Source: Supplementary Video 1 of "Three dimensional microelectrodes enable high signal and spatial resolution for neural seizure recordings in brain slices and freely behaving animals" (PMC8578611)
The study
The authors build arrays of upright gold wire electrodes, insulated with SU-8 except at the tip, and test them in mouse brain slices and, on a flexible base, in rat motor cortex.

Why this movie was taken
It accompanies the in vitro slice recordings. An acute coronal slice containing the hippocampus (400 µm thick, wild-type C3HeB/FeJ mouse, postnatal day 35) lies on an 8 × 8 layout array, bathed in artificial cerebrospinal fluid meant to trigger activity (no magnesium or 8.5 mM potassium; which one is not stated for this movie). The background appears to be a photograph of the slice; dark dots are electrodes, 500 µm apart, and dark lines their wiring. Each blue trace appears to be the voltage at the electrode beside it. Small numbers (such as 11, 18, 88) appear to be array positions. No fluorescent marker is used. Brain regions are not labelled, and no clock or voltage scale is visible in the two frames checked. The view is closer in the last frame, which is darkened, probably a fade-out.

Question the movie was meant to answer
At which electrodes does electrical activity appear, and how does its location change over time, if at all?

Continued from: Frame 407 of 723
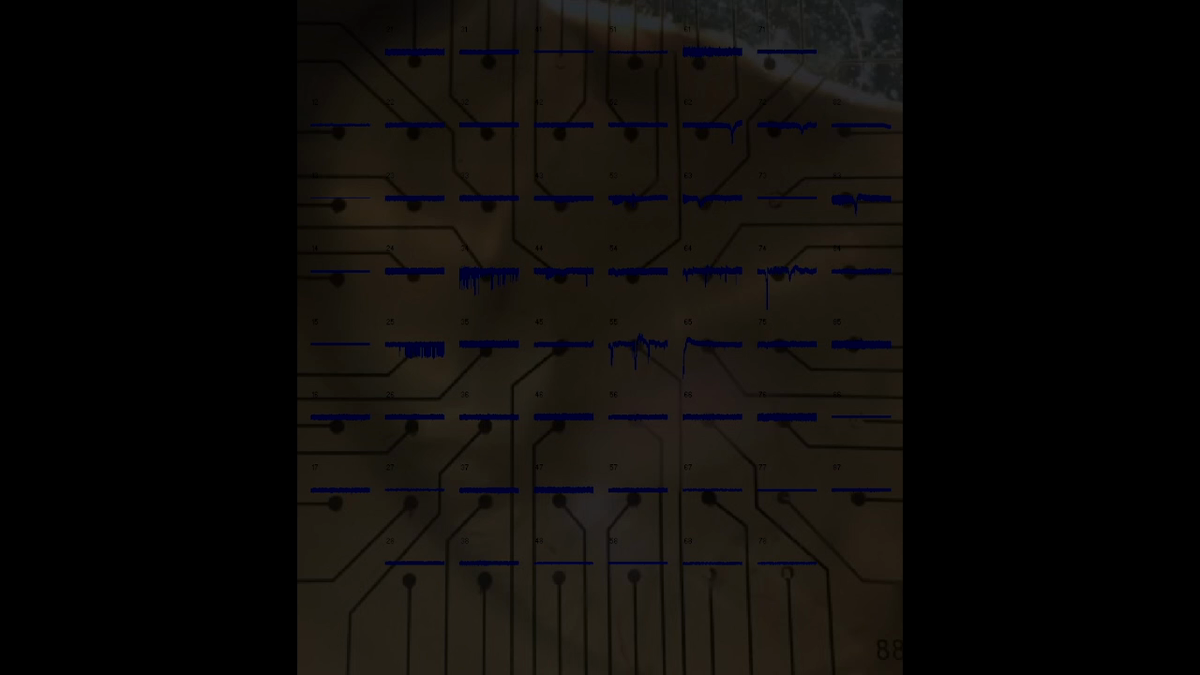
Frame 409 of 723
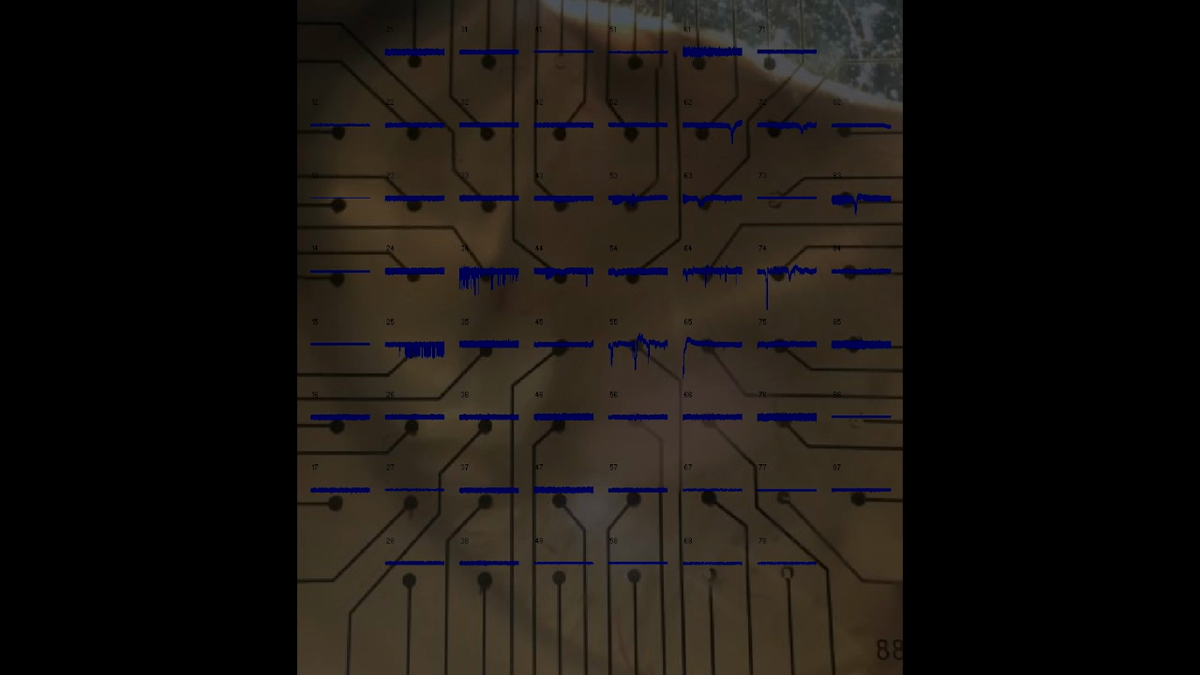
The neurons show no new discharge in this interval. The dips at 62, 72 and 83, the spike at 74 and the runs at 25 and 34 keep their places within their traces while the picture brightens; two frames are too short for a visible advance.

The window does allow 25 and 34 to be compared, if the traces share a time axis. The cells near 34 pause in their larger spikes just as the run near 25 sets in, and 34 then resumes at lower density while 25 continues. The two sites, about 0.7 mm apart, are therefore not driven spike for spike by a common source. Neighbouring 24 and 35 show neither pattern, which argues against interference shared across the array, though a fault confined to channel 25 remains possible. Inhibition linking the two patches could produce such alternation, but one overlap may be chance.

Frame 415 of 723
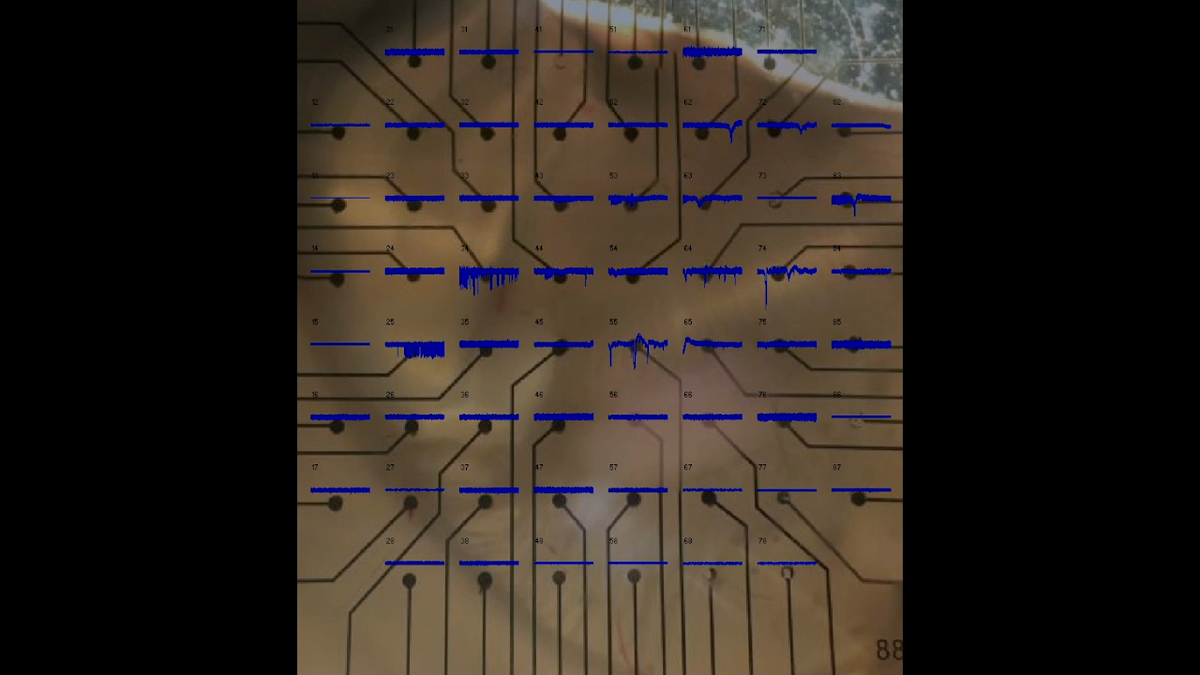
The neurons still show no new burst, but the replayed recording has visibly advanced. The sharp downward phase at 65 has left the window, so only the recovery after that discharge remains, while the dips at 62, 72, 74 and 83 have shifted slightly toward the older end of their traces. The loss of the large deflection at 65 is therefore the passing of an old event, not a change in those cells. The step is too short to show whether 62 and 72 recruit other sites.

Near 25, the same older stretch of signal now looks more filled in than it did one step ago, so gaps between its deflections depend partly on how the trace is drawn and its fine timing cannot be read here. The start of that run and the pause at 34 do keep their relative places, and in the first pass 25 was also silent during much of the densest firing at 34. Alternation through inhibition thus remains possible, though the short early run at 25 overlapped the rise at 34.

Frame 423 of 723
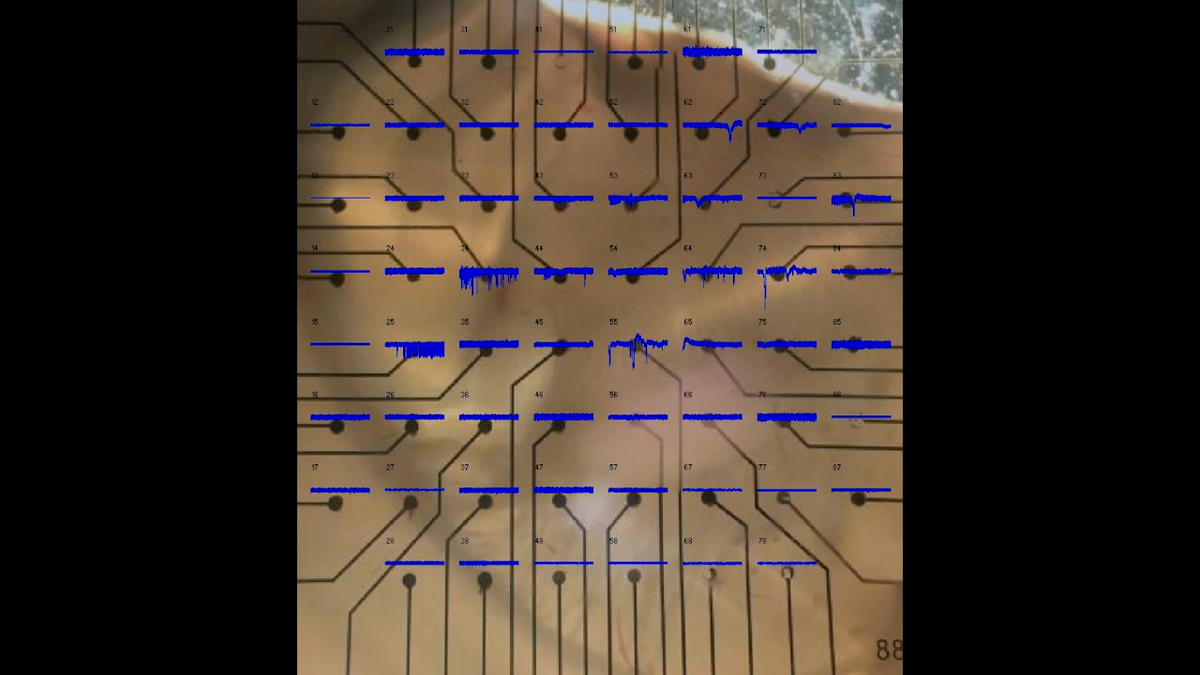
The neurons gave no new burst over this short interval. The replay advanced only slightly, moving the dips at 62, 72, 74 and 83 a little further into the past, while the picture kept brightening with no local change in the tissue.

The held shapes do suggest two kinds of signal. At 62 and 72, single broader dips recover smoothly, as expected when many cells receive synaptic current or discharge loosely together. Near 34, narrow repeated deflections look more like spikes from one or a few cells close to the tip. At 55, downward peaks alternate with an upward swing, probably current reversing as the local burst ends.

The newest end of 82, beside 72, sags slightly after the dips at 72 and 62. This could be weak, delayed recruitment, but it was already present and is small enough to be baseline drift.

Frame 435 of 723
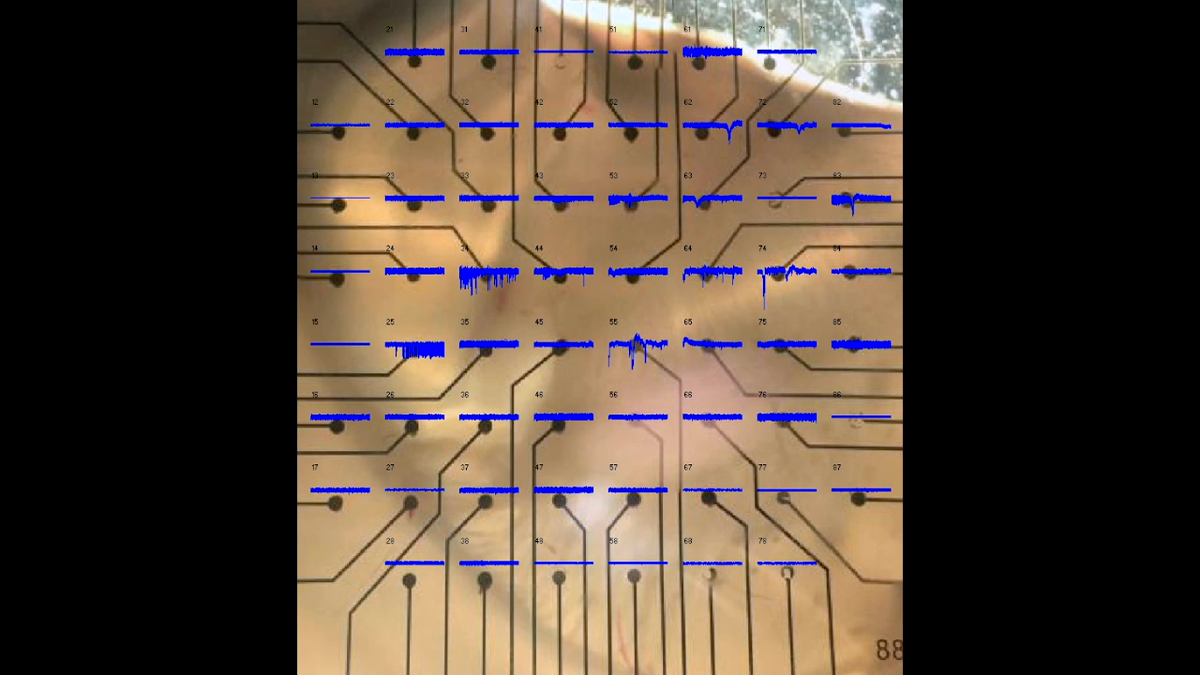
The neurons produced no new burst. The replay crept forward only slightly, carrying the dips at 62, 72, 74 and 83 a little further into the past. The slight sag at 82 has hardly changed, so this step cannot settle whether the dips at 72 and 62 recruited their neighbour.

Now that the slice is fully lit, the activity can be compared with its structure. Every clear deflection in this window comes from electrodes numbered 2 to 5 in their second digit; the rows ending in 6, 7 and 8 stay flat, as do the first row and first column. The dark curved band, probably white matter, runs through part of the quiet region, near 27 and 38. Axon bundles lack the dense cell bodies and synapses that generate large local field signals, which may explain some of the silence. It cannot explain all of it, because many quiet electrodes lie off the band. At 68, 78 and 86 the tip appears as an open ring without a dark centre and the trace is thin, so silence there probably reflects the electrode; 71 lies at the very edge of the slice. Elsewhere poor contact or less excitable tissue remain possible.

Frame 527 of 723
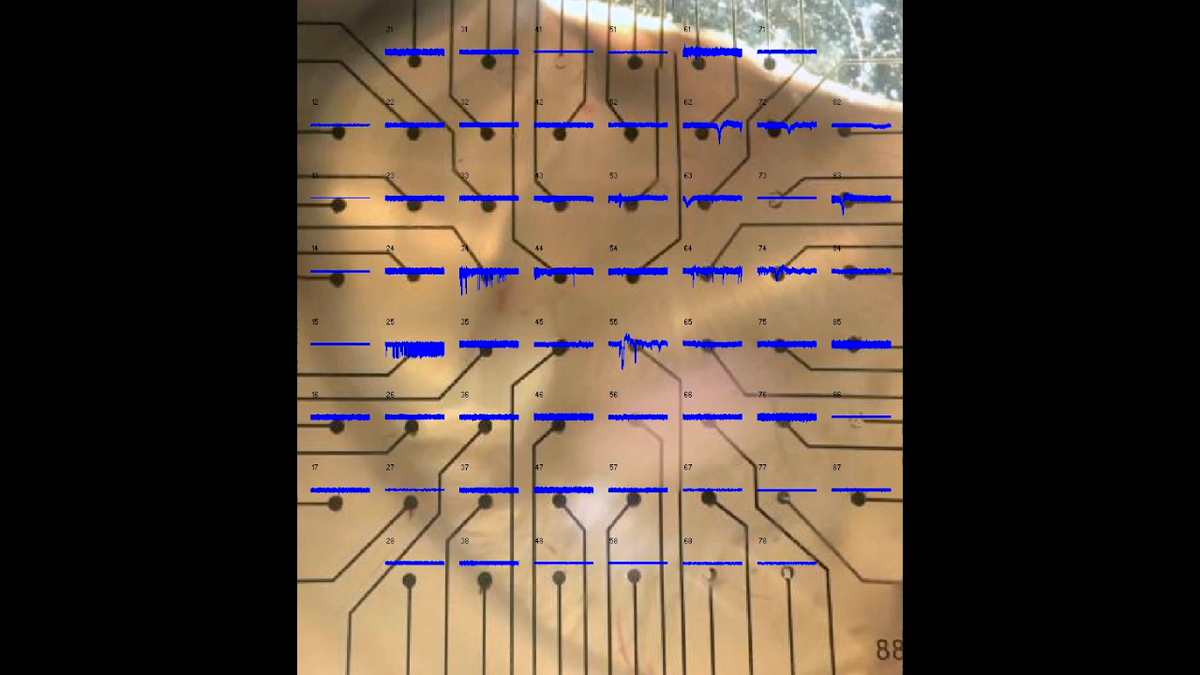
Most local groups are recovering rather than recruiting their neighbours. The replay has now advanced by roughly a sixth of its window, enough to show what followed the paired dips at 72 and 62: both populations return toward baseline, and no discharge follows at 52, 61 or 63. At 82 the trace makes a slow, shallow sag, about a fifth as deep as the dip at 62 and later than it, and has now nearly recovered. The return makes simple drift less likely, so weak, delayed recruitment or current spreading from a distance remains possible, but the signal is small. After its dip, 62 sits slightly above baseline for longer than the dip lasted, perhaps reflecting slow return currents or inhibition after the burst, although amplifier filtering can create the same overshoot.

The cells near 64 add small downward deflections at the newest end, while 55 shows only minor fluctuations after its burst. Firing near 34, whose spikes had been shrinking, has stopped, leaving the newest sixth or so flat, and 25 keeps firing or keeps its artefact. These match the first pass, supporting a replay. The sharp spike at 74 and the recovery at 65 have simply scrolled out of view; they did not stop during this interval.

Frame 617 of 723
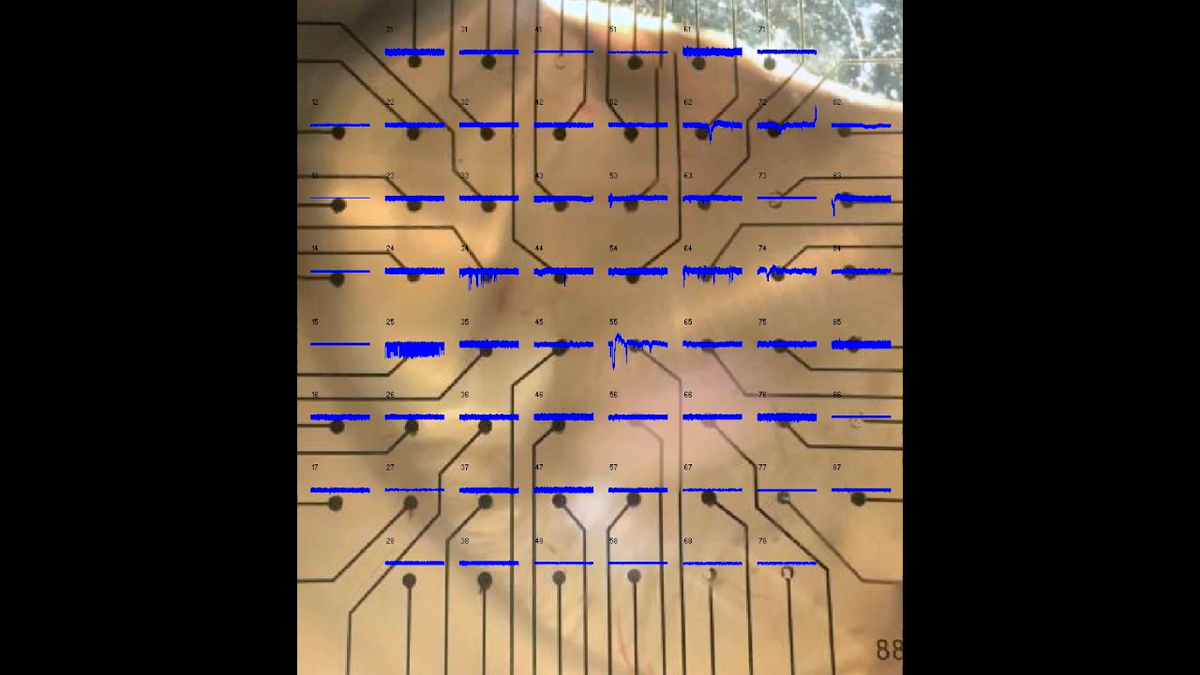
Neurons near 72 are starting a second discharge while every other group recovers, tires or continues as before. The trace at 72 stays near flat until late in this interval, then climbs steeply at its newest end. This matches the event seen in the first pass, so it is the same discharge replayed, not another one.

The upward phase comes first, with no clear dip before it, whereas the earlier event at 72 was downward. An upward start, if upward means positive, would fit current leaving cells near the tip to balance inward current elsewhere, such as on distant dendrites, although an electrode artefact could also look like this. The trace at 62 shows no matching change, so the two sites are still not firmly coupled.

Near 34, the spikes have been absent for about the newest third of the window, consistent with adaptation or lost drive. Neighbouring 24, 35 and 44 did not take over. Cells near 64 still give small dips. At 25 the newest deflections are beginning to shrink and separate, the same run-down that ended the first pass.

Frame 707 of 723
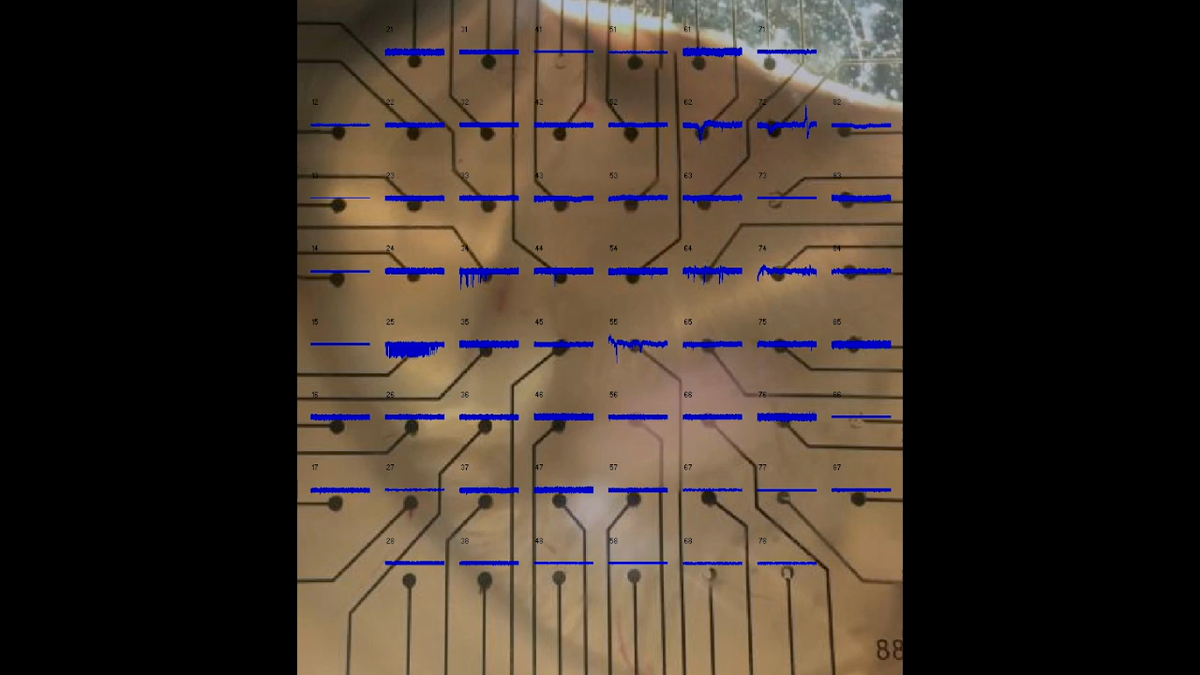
The repetitive discharge near 25 is running down after a long stretch of nearly constant depth, as it did at the end of the first pass, now seen in more detail. Its newest deflections shrink step by step, and the trace ends near baseline. This makes a physiological source more likely than a fixed recording artefact, although the replay is not a second occurrence. Shrinking spikes may mean that strongly depolarized cells have inactivated sodium channels, or that fewer cells are firing together; the trace cannot separate these.

Cells near 72 complete the replayed discharge: the upward peak is followed by a sharp downward phase and a quick return to baseline. Neighbours 62 and 82 show no matching event, so this burst stays local.

Near 34 the pause has lengthened to about half the window, and 64 adds no more clear dips. Activity is therefore subsiding patch by patch, at different times, with no slice-wide wave as the picture begins to fade.

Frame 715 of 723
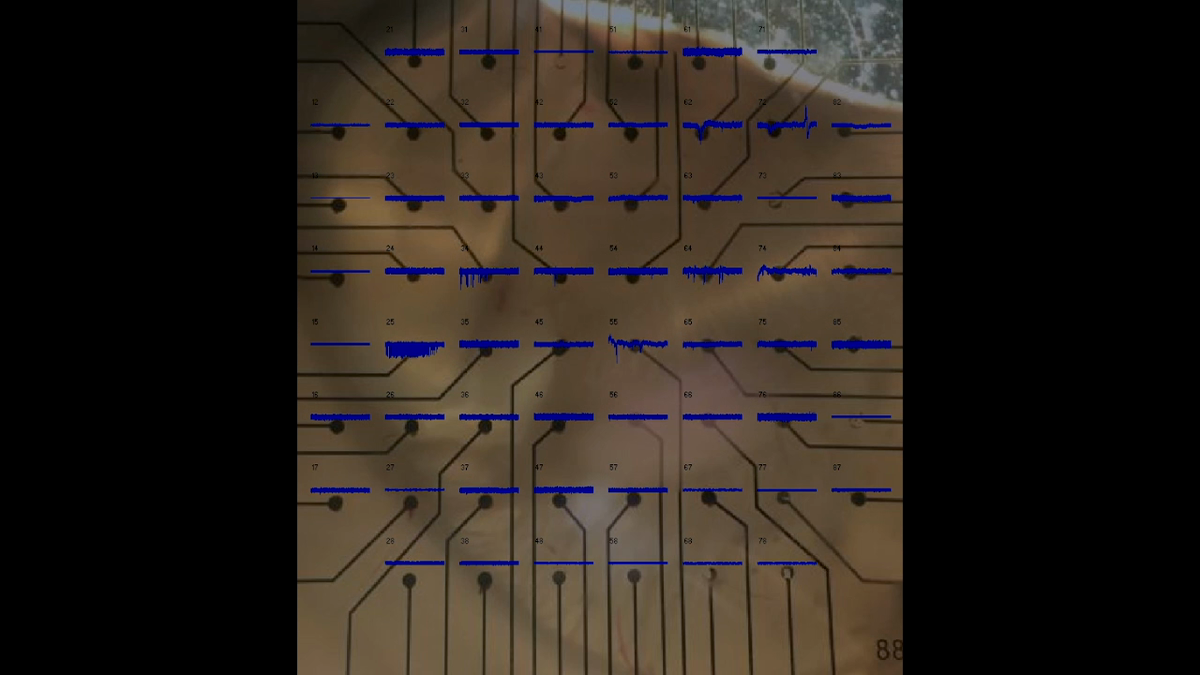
The neurons show no new discharge, and this interval cannot tell whether they are resting or firing. The burst at 72, the last spikes near 34 and the shrinking run near 25 all keep their places in their traces while tissue and bath darken together. The traces move in small jumps with pauses of this length or longer elsewhere in the replay, so their stillness here means only that no new recording was shown.

The trace adds one detail about the run-down at 25: its last deflections are separated by visible gaps as well as being smaller, so firing probably slowed as it weakened. Slowing fits fading excitatory drive or growing potassium currents somewhat better than sodium-channel inactivation alone, which often shrinks spikes while firing is still rapid, although the drawing limits fine timing. Neighbouring 24, 26 and 35 show no matching decline, so the change is local to those cells or to that channel. Whether 25 stops, as 34 did, remains unseen.

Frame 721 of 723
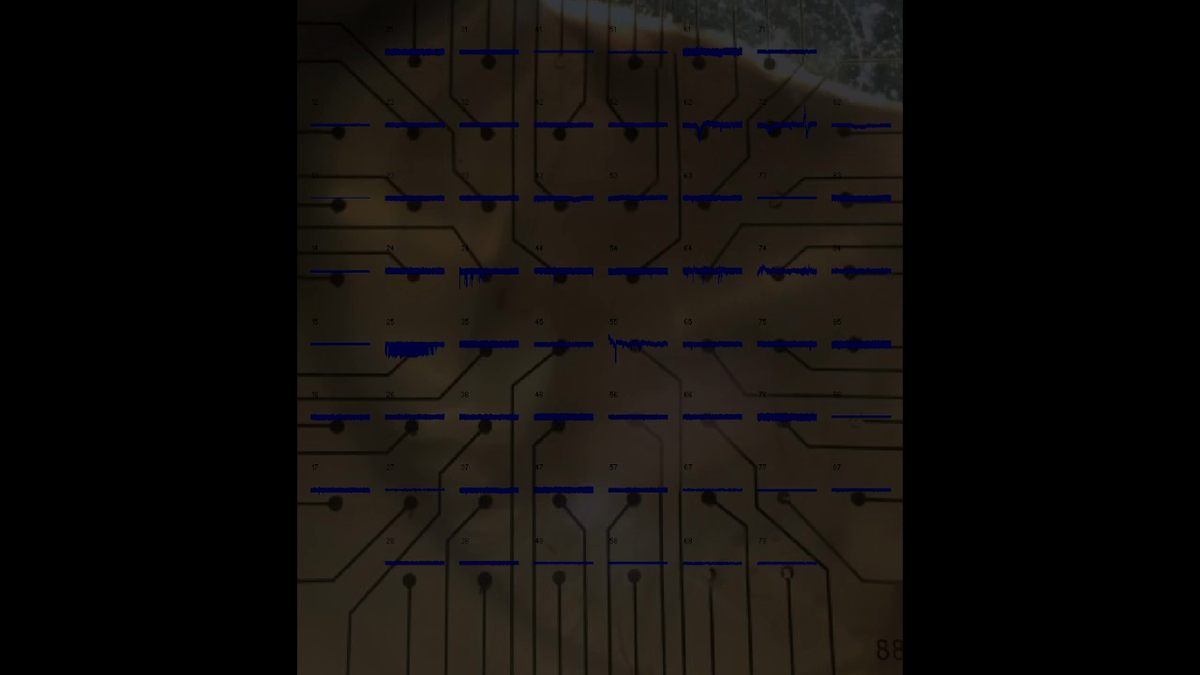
The neurons produced no new discharge before the movie closed. The traces crept forward very slightly while tissue and bath faded together. That small advance adds only flat signal at the newest end of 25, where no further deflection followed the shrinking ones. It is consistent with the run there stopping, as the one near 34 did, but is too short to show it. The cells near 72 likewise stay near baseline after their burst, and 62 and 82 show no delayed response.

Taken together, the two passes show one stretch of activity, most of its second part replayed, confined to a few sites and changing place over time. A discharge at 65 is followed by 55 and 64, 53, 54 and 74, then 44 and 63, broadly outward; 64, 53, 83 and 55 then fire nearly together; 72 and 62 follow, then 72 alone, with longer runs at 34 and 25. Probably small excitable groups, linked strongly enough for short-range spread but not for recruiting the whole slice, fire until adaptation or synaptic depression quiets them. No wave crosses the slice, but with electrodes 500 µm apart and uneven noise, spread between the tips could be missed.

